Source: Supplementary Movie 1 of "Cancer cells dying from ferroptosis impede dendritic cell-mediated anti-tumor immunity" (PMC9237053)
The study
The authors study ferroptosis, an iron-dependent form of cell death involving lipid peroxidation, in cancer cells, and test how immune cells respond to such cells. They made mouse MCA205 fibrosarcoma cells in which doxycycline switches on knockdown of GPX4, an enzyme that counteracts lipid peroxidation (iGPX4KD cells).

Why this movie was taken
To characterise this inducible model. Cells were seeded with doxycycline (1 µg/ml), the lipid peroxidation inhibitor Ferrostatin-1 (0.5 µM) and SytoxGreen (1 µM). After 48 h they were washed and given fresh medium without Ferrostatin-1 or doxycycline. Green is SytoxGreen, which marks cells whose plasma membrane has become permeable; grey is the transmitted-light image. Single panel, field 1.70 x 1.27 mm, scale bar 300 µm. The printed clock runs from day 0, 0:00 to day 3, 5:09 in the last usable frame. Overlaid caption text is not part of the image. A companion movie shows cells washed into medium with Ferrostatin-1.

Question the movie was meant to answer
How do the cells' number, shape and SytoxGreen signal behave before and after Ferrostatin-1 is removed, and with what timing across the population?

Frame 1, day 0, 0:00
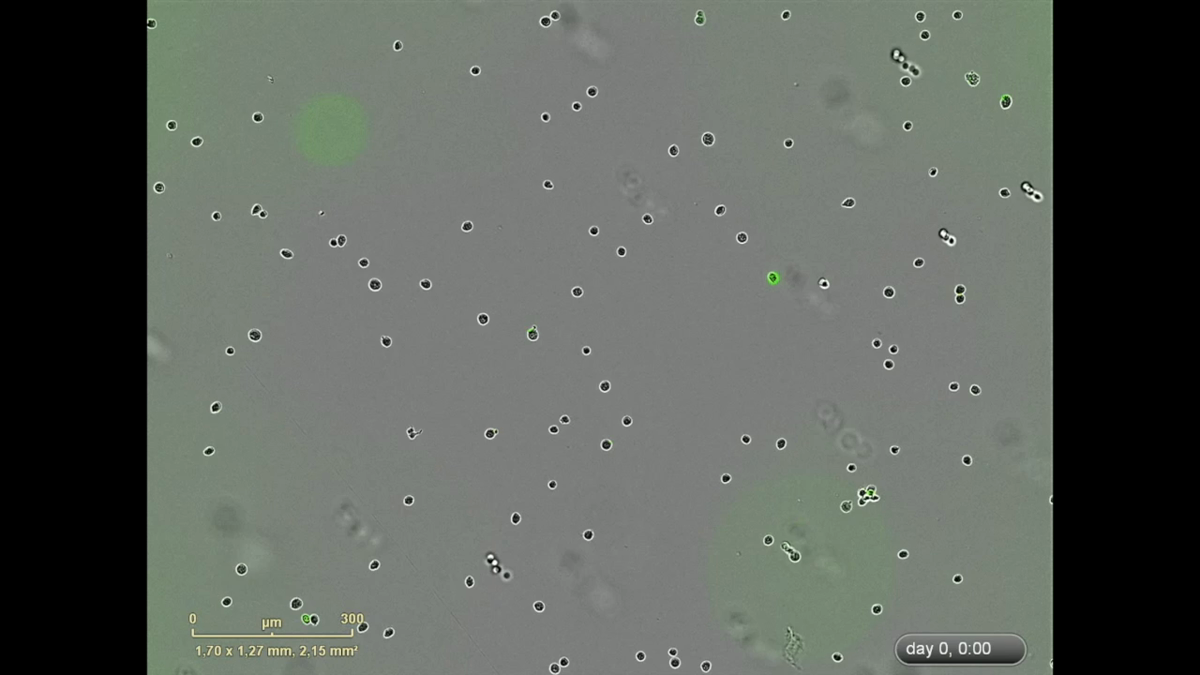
These MCA205 fibrosarcoma cells normally depend on GPX4, which uses glutathione to reduce phospholipid hydroperoxides to harmless alcohols before iron can turn them into radicals that spread damage through the membrane. Doxycycline now starts silencing GPX4, but existing enzyme has to be degraded or diluted by division, so the cells are probably still well protected. As GPX4 falls, Ferrostatin-1 should take over by trapping lipid radicals. The 48 h washout will test whether the cells then rely on the drug alone. It removes doxycycline too, so GPX4 could in principle recover, though probably more slowly than Ferrostatin-1 is lost.

At this moment the cells have just been seeded: roughly a hundred lie scattered, mostly single and rounded, without the spread, elongated shape of attached fibrosarcoma cells. This rounding reflects detachment and incomplete adhesion, not death, because almost all exclude SytoxGreen, a dye that lights up on binding nucleic acid once the plasma membrane leaks. The few positive cells and labelled fragments are most likely casualties of harvesting, since knockdown has had no time to act, and they set the background level of death. The broad, faint discs are probably out-of-focus fluorescence rather than dying cells.

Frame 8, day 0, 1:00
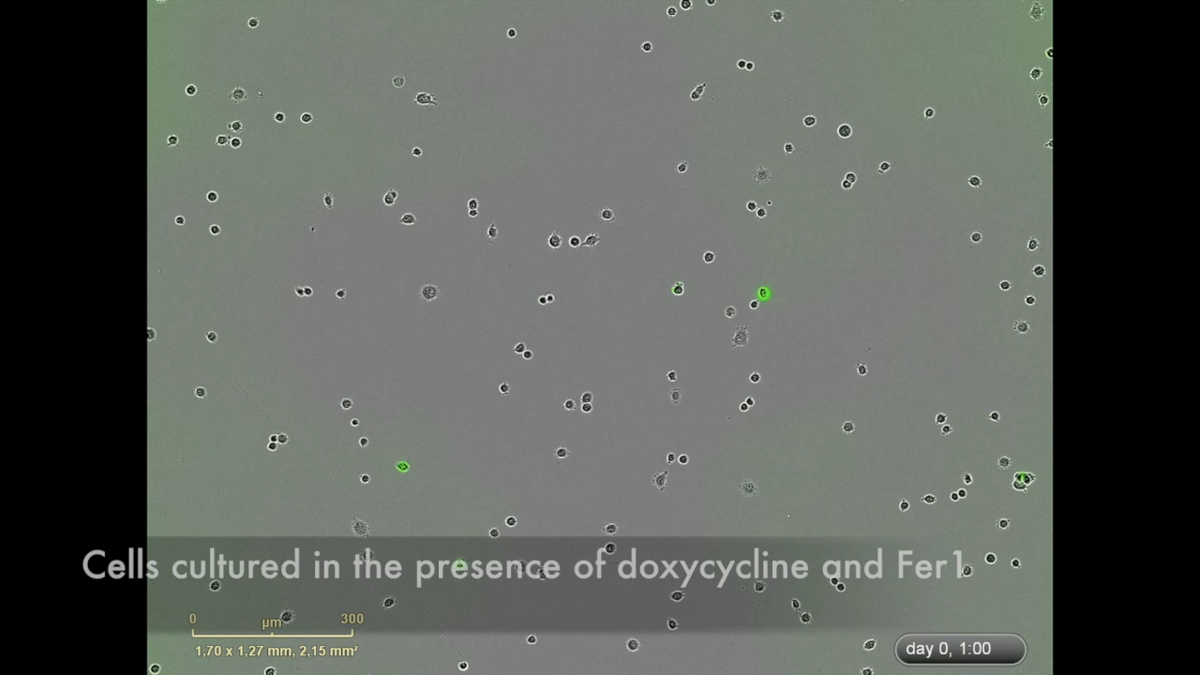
The cells have begun to attach. After one hour a minority have flattened into dim, broader bodies with fringed or short pointed edges, while most are still round and bright-rimmed. Their integrins are probably gripping matrix proteins adsorbed to the plastic, letting actin push out the first filopodia and lamellipodia. The mix of shapes suggests that adhesion proceeds at different rates from cell to cell. The cells' arrangement has changed completely in a single recorded step, which fits loosely settled cells being carried by the medium (or a shift of the field) rather than migration, so individuals cannot be followed across it.

Only a handful of cells carry SytoxGreen, about as before, so spreading brings no wave of membrane rupture. GPX4 loss should barely have started, so this says little yet about Ferrostatin-1's protection. The broad faint discs have gone, supporting the earlier reading of out-of-focus fluorescence, perhaps from floating stained material that has since settled or drifted away.

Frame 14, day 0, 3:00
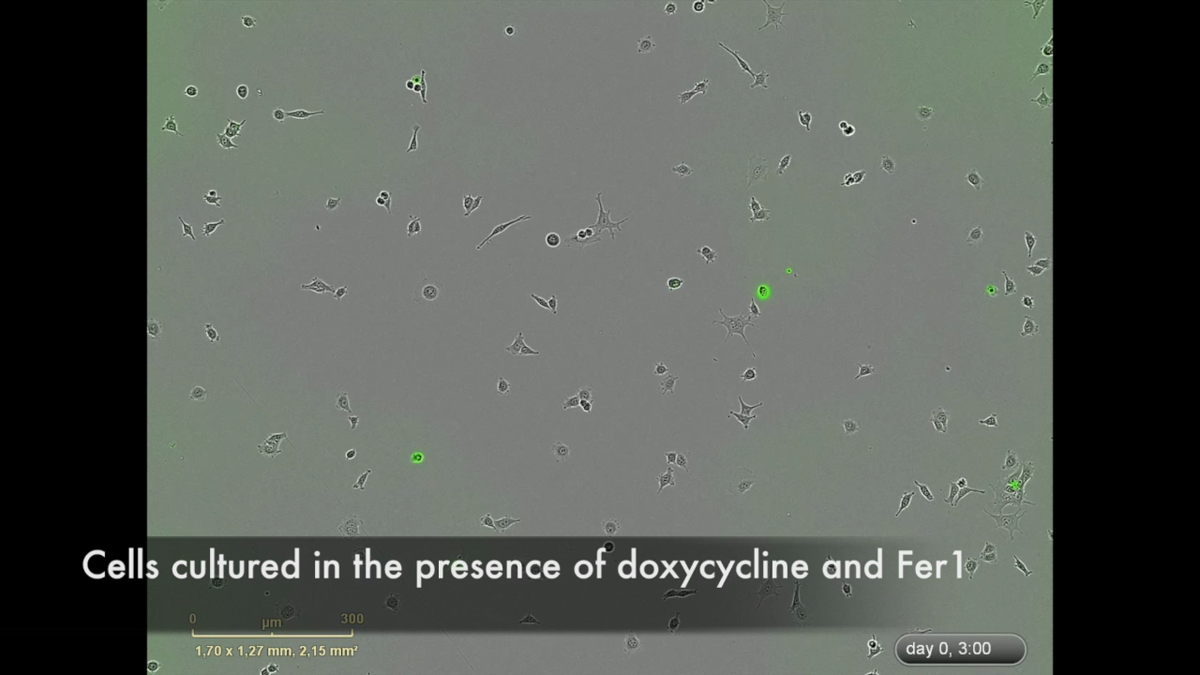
The fibrosarcoma cells are now anchored and building polarised, mesenchymal shapes. Most cells can be matched to nearby positions over these two hours, unlike in the first hour, which suggests that adhesions now hold them. Many rounded cells had flattened by 2:00, and by 3:00 they have drawn out into spindles or multi-pointed stars. Actin protrusion, contractility and growing focal adhesions probably drive this. A round trio in the lower left spreads into a joined patch, while other cells remain round. One already flattened, fringed cell loses its fringe and becomes a smooth disc by 3:00, so spreading can reverse; early mitotic rounding is another possibility.

The brightest SytoxGreen-positive cells stay compact, as expected of dead cells unable to power their cytoskeleton, and one shifts sideways without spreading, probably because it is loosely held. A few additional small labelled spots appear, some probably drifting debris. Cell number shows no clear rise, and the intact majority argues against early toxicity from the treatment.

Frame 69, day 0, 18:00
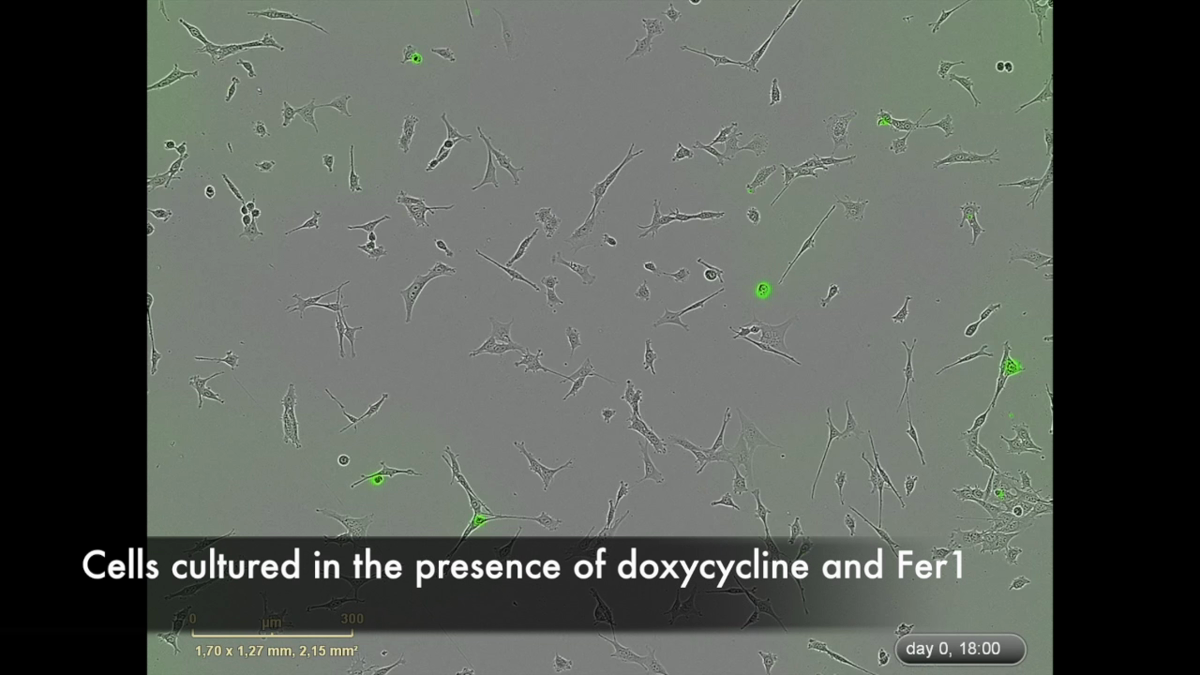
The fibrosarcoma cells are now growing and migrating as a healthy mesenchymal population, 18 hours into knockdown. They draw out into long spindles and branched shapes, change position and partners between recorded steps, and become visibly more numerous. Division contributes: by 10:00 one elongated cell in the lower left has been replaced by a tight round pair, and another round pair seen at 8:00 seems to re-spread as two small cells. One neighbour stays round throughout, too long for mitosis, yet excludes SytoxGreen, so it is probably just poorly adherent.

Membrane rupture remains rare. Some SytoxGreen moves without new death: a compact, loosely held corpse in the lower left slides to and fro over some 75 µm, until a spindle cell meets it at 14:00. By 17:00 the corpse has been carried roughly 100 µm alongside that cell, probably stuck to its surface or being engulfed. Labelled spots on other extended cells may likewise be attached remains. GPX4 has probably begun to fall, but without a knockdown readout, survival cannot yet be credited to Ferrostatin-1 rather than residual enzyme.

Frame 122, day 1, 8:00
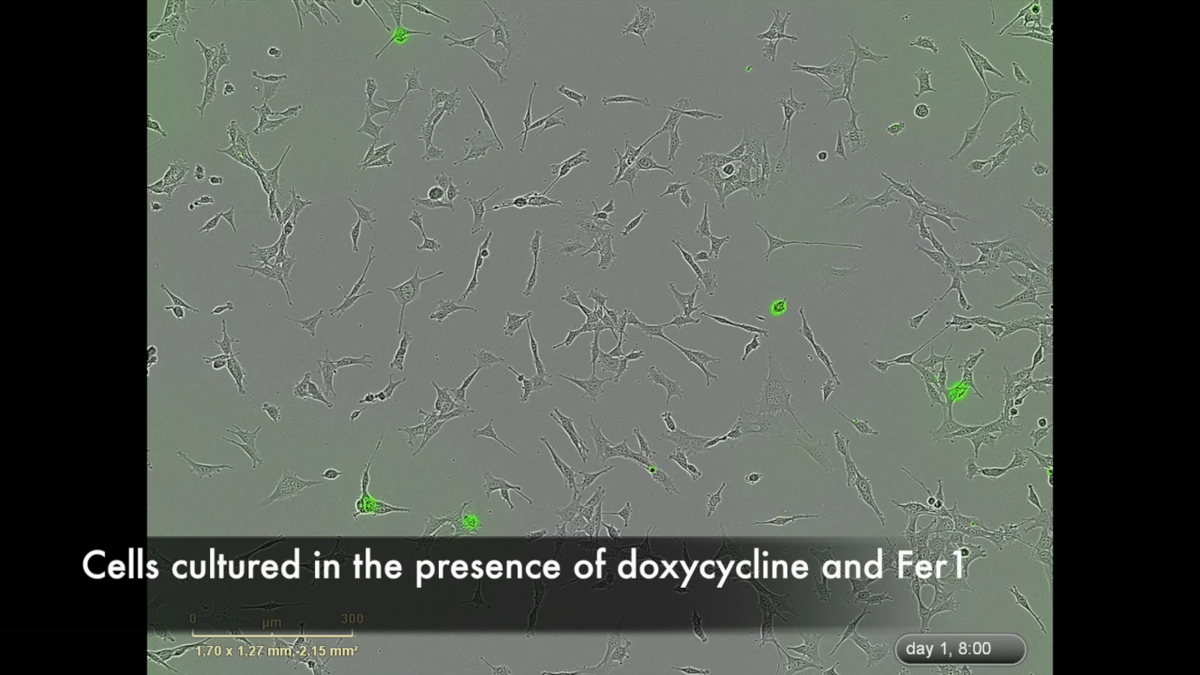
The fibrosarcoma cells keep proliferating through 32 hours of knockdown, and scattered spindles are becoming linked networks and small clusters, densest toward the right of the field. Mitosis supplies at least part of the increase: several tight, bright pairs appear around 22:00, with more over the following hours, and the surroundings fill with spread cells. Division should also dilute any remaining GPX4, so reliance on Ferrostatin-1 is probably growing, although its contribution still cannot be separated from that of residual enzyme.

SytoxGreen-positive bodies stay few while intact cells multiply, so the labelled fraction falls and no wave of rupture accompanies growth. Much of the signal is persistent remains. One round corpse holds its place until a cell touches it around day 1, 5:00, and by 8:00 it has been displaced and deformed. Another labelled mass stays with moving, changing neighbours, and an unlabelled round pair appears beside it at 3:00. This favours attached or engulfed remains over fresh death, without distinguishing the two.

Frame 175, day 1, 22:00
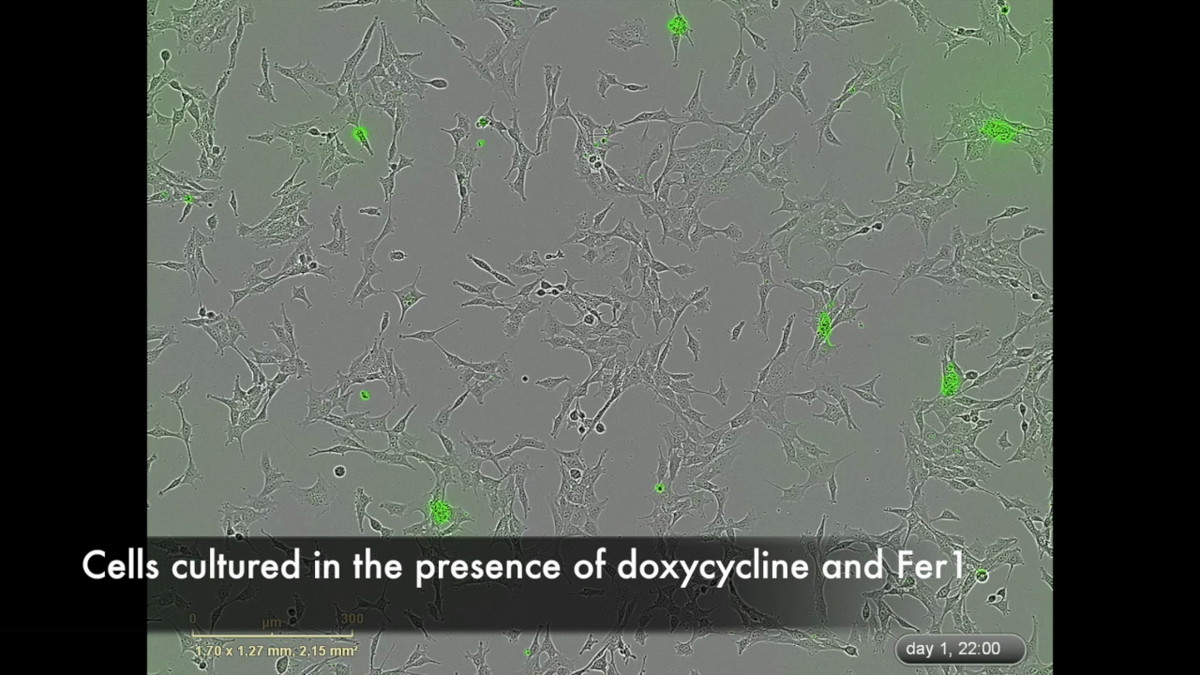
The fibrosarcoma cells continue to proliferate and at 46 hours form a dense but not confluent network, cell cover having grown from under 40% of the visible area at day 1, 8:00 to over 55%. Spindles have merged into broad multicellular strands, and tight, bright round pairs keep appearing among them, consistent with ongoing mitosis. After this long in doxycycline, GPX4 is probably well depleted, so the growth fits effective lipid-radical trapping by Ferrostatin-1, though only its removal can show dependence.

SytoxGreen still reports few deaths, although separate labelled bodies roughly double, from about 9 to 19, partly because remains break up. The round corpse near the right, already displaced, is held by a spindle by 9:00, moves with its neighbours, and by 20:00 is drawn into an elongated, granular mass. Two labelled masses in the lower left converge into one by 20:00. Living cells are probably pulling on, or engulfing, old remains. Compact bodies newly seen at the upper right by 11:00 and at the upper edge by 16:00 could be fresh ruptures or arriving corpses; the first later spreads into grains within a cell cluster.

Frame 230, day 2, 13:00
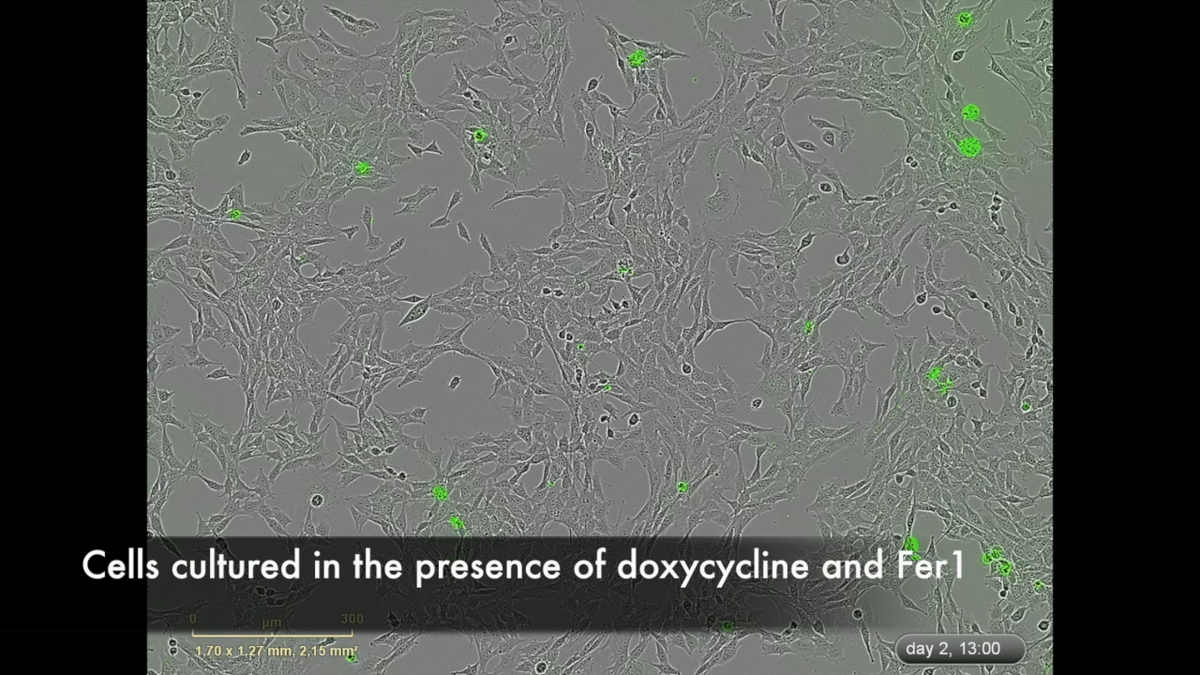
The fibrosarcoma cells keep growing well past the nominal 48 h point, filling many gaps with broad, aligned sheets. Bright round pairs continue to appear among them, consistent with mitosis. No wave of rounding or rupture follows day 2, 0:00, and the caption still says Ferrostatin-1 is present at 61 h, so washout seems to come later on this clock than the stated 48 h and this survival does not test its removal. With GPX4 probably low, continued growth still fits effective lipid-radical trapping.

SytoxGreen remains confined to a small minority, with no net rise in labelled bodies (about 20) as cell cover grows from under 60% to 80%. Most are old remains being dispersed. The upper-right mass, with round cells against it at 5:00, is two touching bodies by 8:00 and two separate ones by 10:00; the mass below it breaks up from 5:00, and another shrinks. Cells probably pull remains apart, perhaps sharing or digesting engulfed material. Several additional labelled bodies near the right edge could be scattered deaths or arrivals, reflecting low background loss.

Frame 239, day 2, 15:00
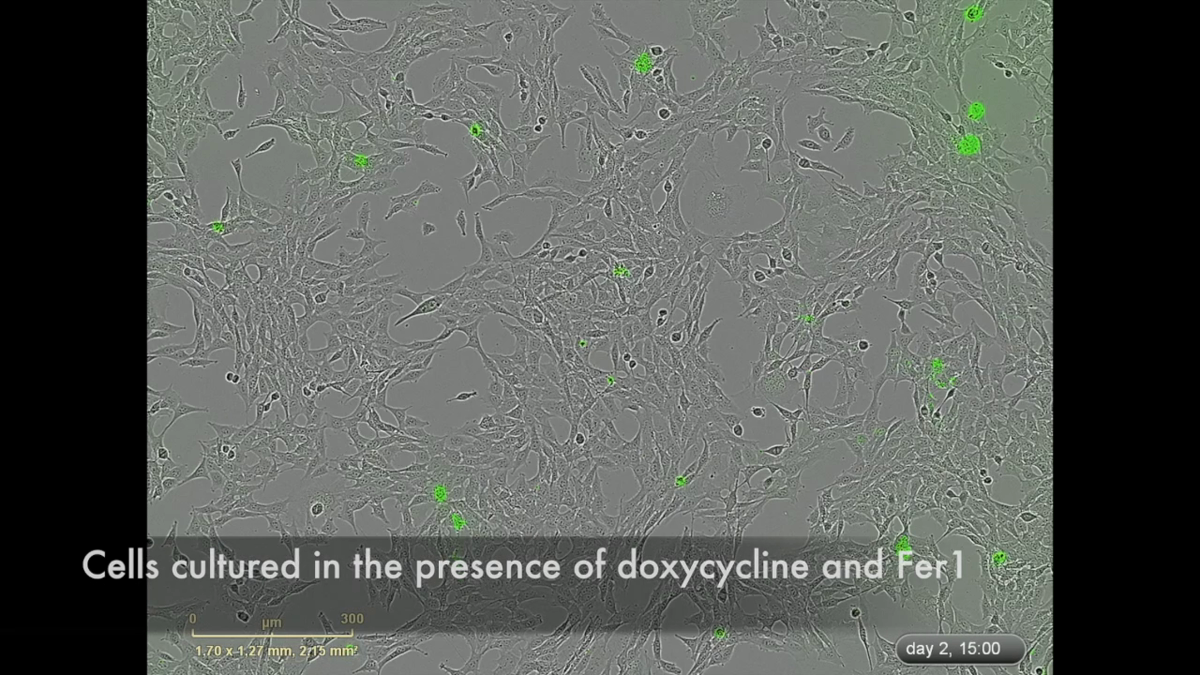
The fibrosarcoma cells remain attached, motile and largely intact, with no sign of ferroptosis spreading through the sheet. In the central-left gap a rounded cell has re-spread as a spindle by 14:00, so at least some rounding is reversible, and tight round pairs still fit mitosis.

Near the lower right, a loosely held group of SytoxGreen-positive bodies and dark, round neighbours drops to one bright body with few round cells between 14:00 and 15:00. This loss is local: across the visible field the round cells do not become fewer, labelled bodies stay near 18, and spread cells and well-embedded corpses stay put. Drift of poorly attached cells in the medium, or their uptake by neighbours, explains it better than rinsing, and the caption still names Ferrostatin-1 although it is beginning to fade.

Lipid-radical trapping is therefore probably still in place, and this calm says nothing about its loss. The labelled mass above that group keeps dispersing into fainter grains, as old remains have before.

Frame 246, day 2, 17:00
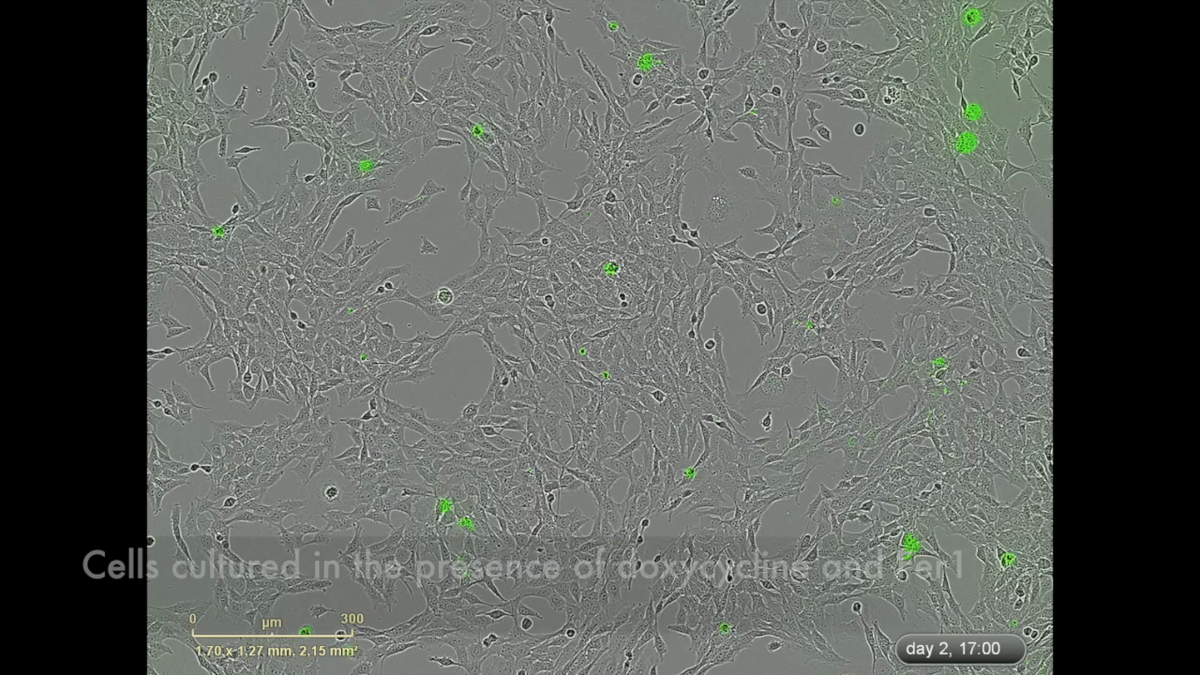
The fibrosarcoma cells still form a living, motile sheet, with no coordinated rounding or loss of membrane integrity. At the edge of the central-left gap, a large spindle cell retracts into a ball by 16:00 and is a bright-rimmed sphere by 17:00. Its SytoxGreen is weak but not absent: a faint signal lay over its granular centre while it was still a spindle, and this strengthens as it rounds. Its membrane may therefore already be starting to leak, although engulfed remains gathered by the rounding would look similar, and mitotic rounding is not excluded. Division or further dye entry would decide between them. Other round cells and pairs remain scattered as before.

SytoxGreen appears at a few additional sites, mostly small spots, including two in the sheet beside this cell. They could be isolated deaths or carried fragments. Near the centre, diffuse labelled grains become a compact signal on a round cell, perhaps old remains gathered as a host cell rounds up. The sheet meanwhile keeps closing its gaps, so nothing yet suggests that Ferrostatin-1 protection is failing.

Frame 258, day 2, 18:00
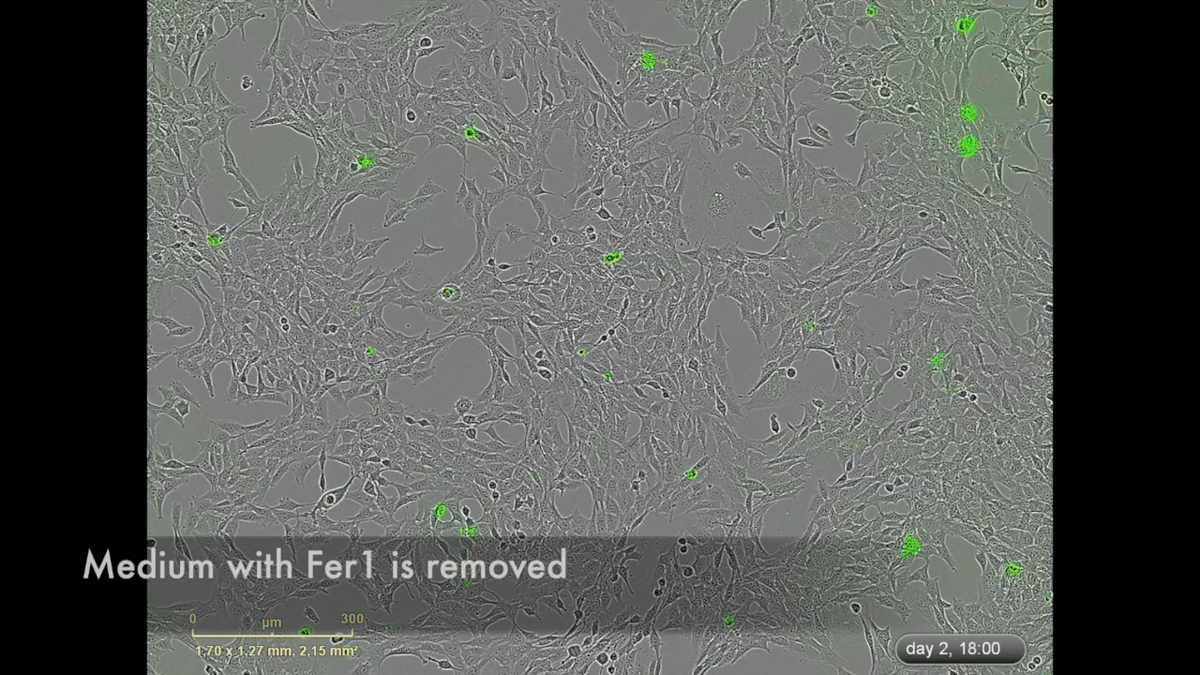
The fibrosarcoma sheet is still intact and spread as the caption announces removal of Ferrostatin-1, at 66 h on this clock. Nothing in the cells shows rinsing yet: gaps are no wider, cell cover is at its highest so far, and round cells are as numerous as an hour before, some having vanished and others appeared as expected from motility and mitotic turnover. The companion well is likewise undisturbed at 18:00. This image is therefore probably the last before the medium change.

The bright-rimmed sphere beside the central-left gap now shows several times more SytoxGreen inside its rim than an hour earlier, so its membrane has most likely become permeable. This makes mitosis unlikely and favours death around the time of rounding. Because it had rounded by 17:00, before the announced removal, it is probably a background death, perhaps ferroptotic in a poorly protected cell; SytoxGreen cannot identify the mechanism.

SytoxGreen shows no general rise. Once trapping is lost and if GPX4 is low, lipid peroxides should start accumulating, but membranes need not fail at once.

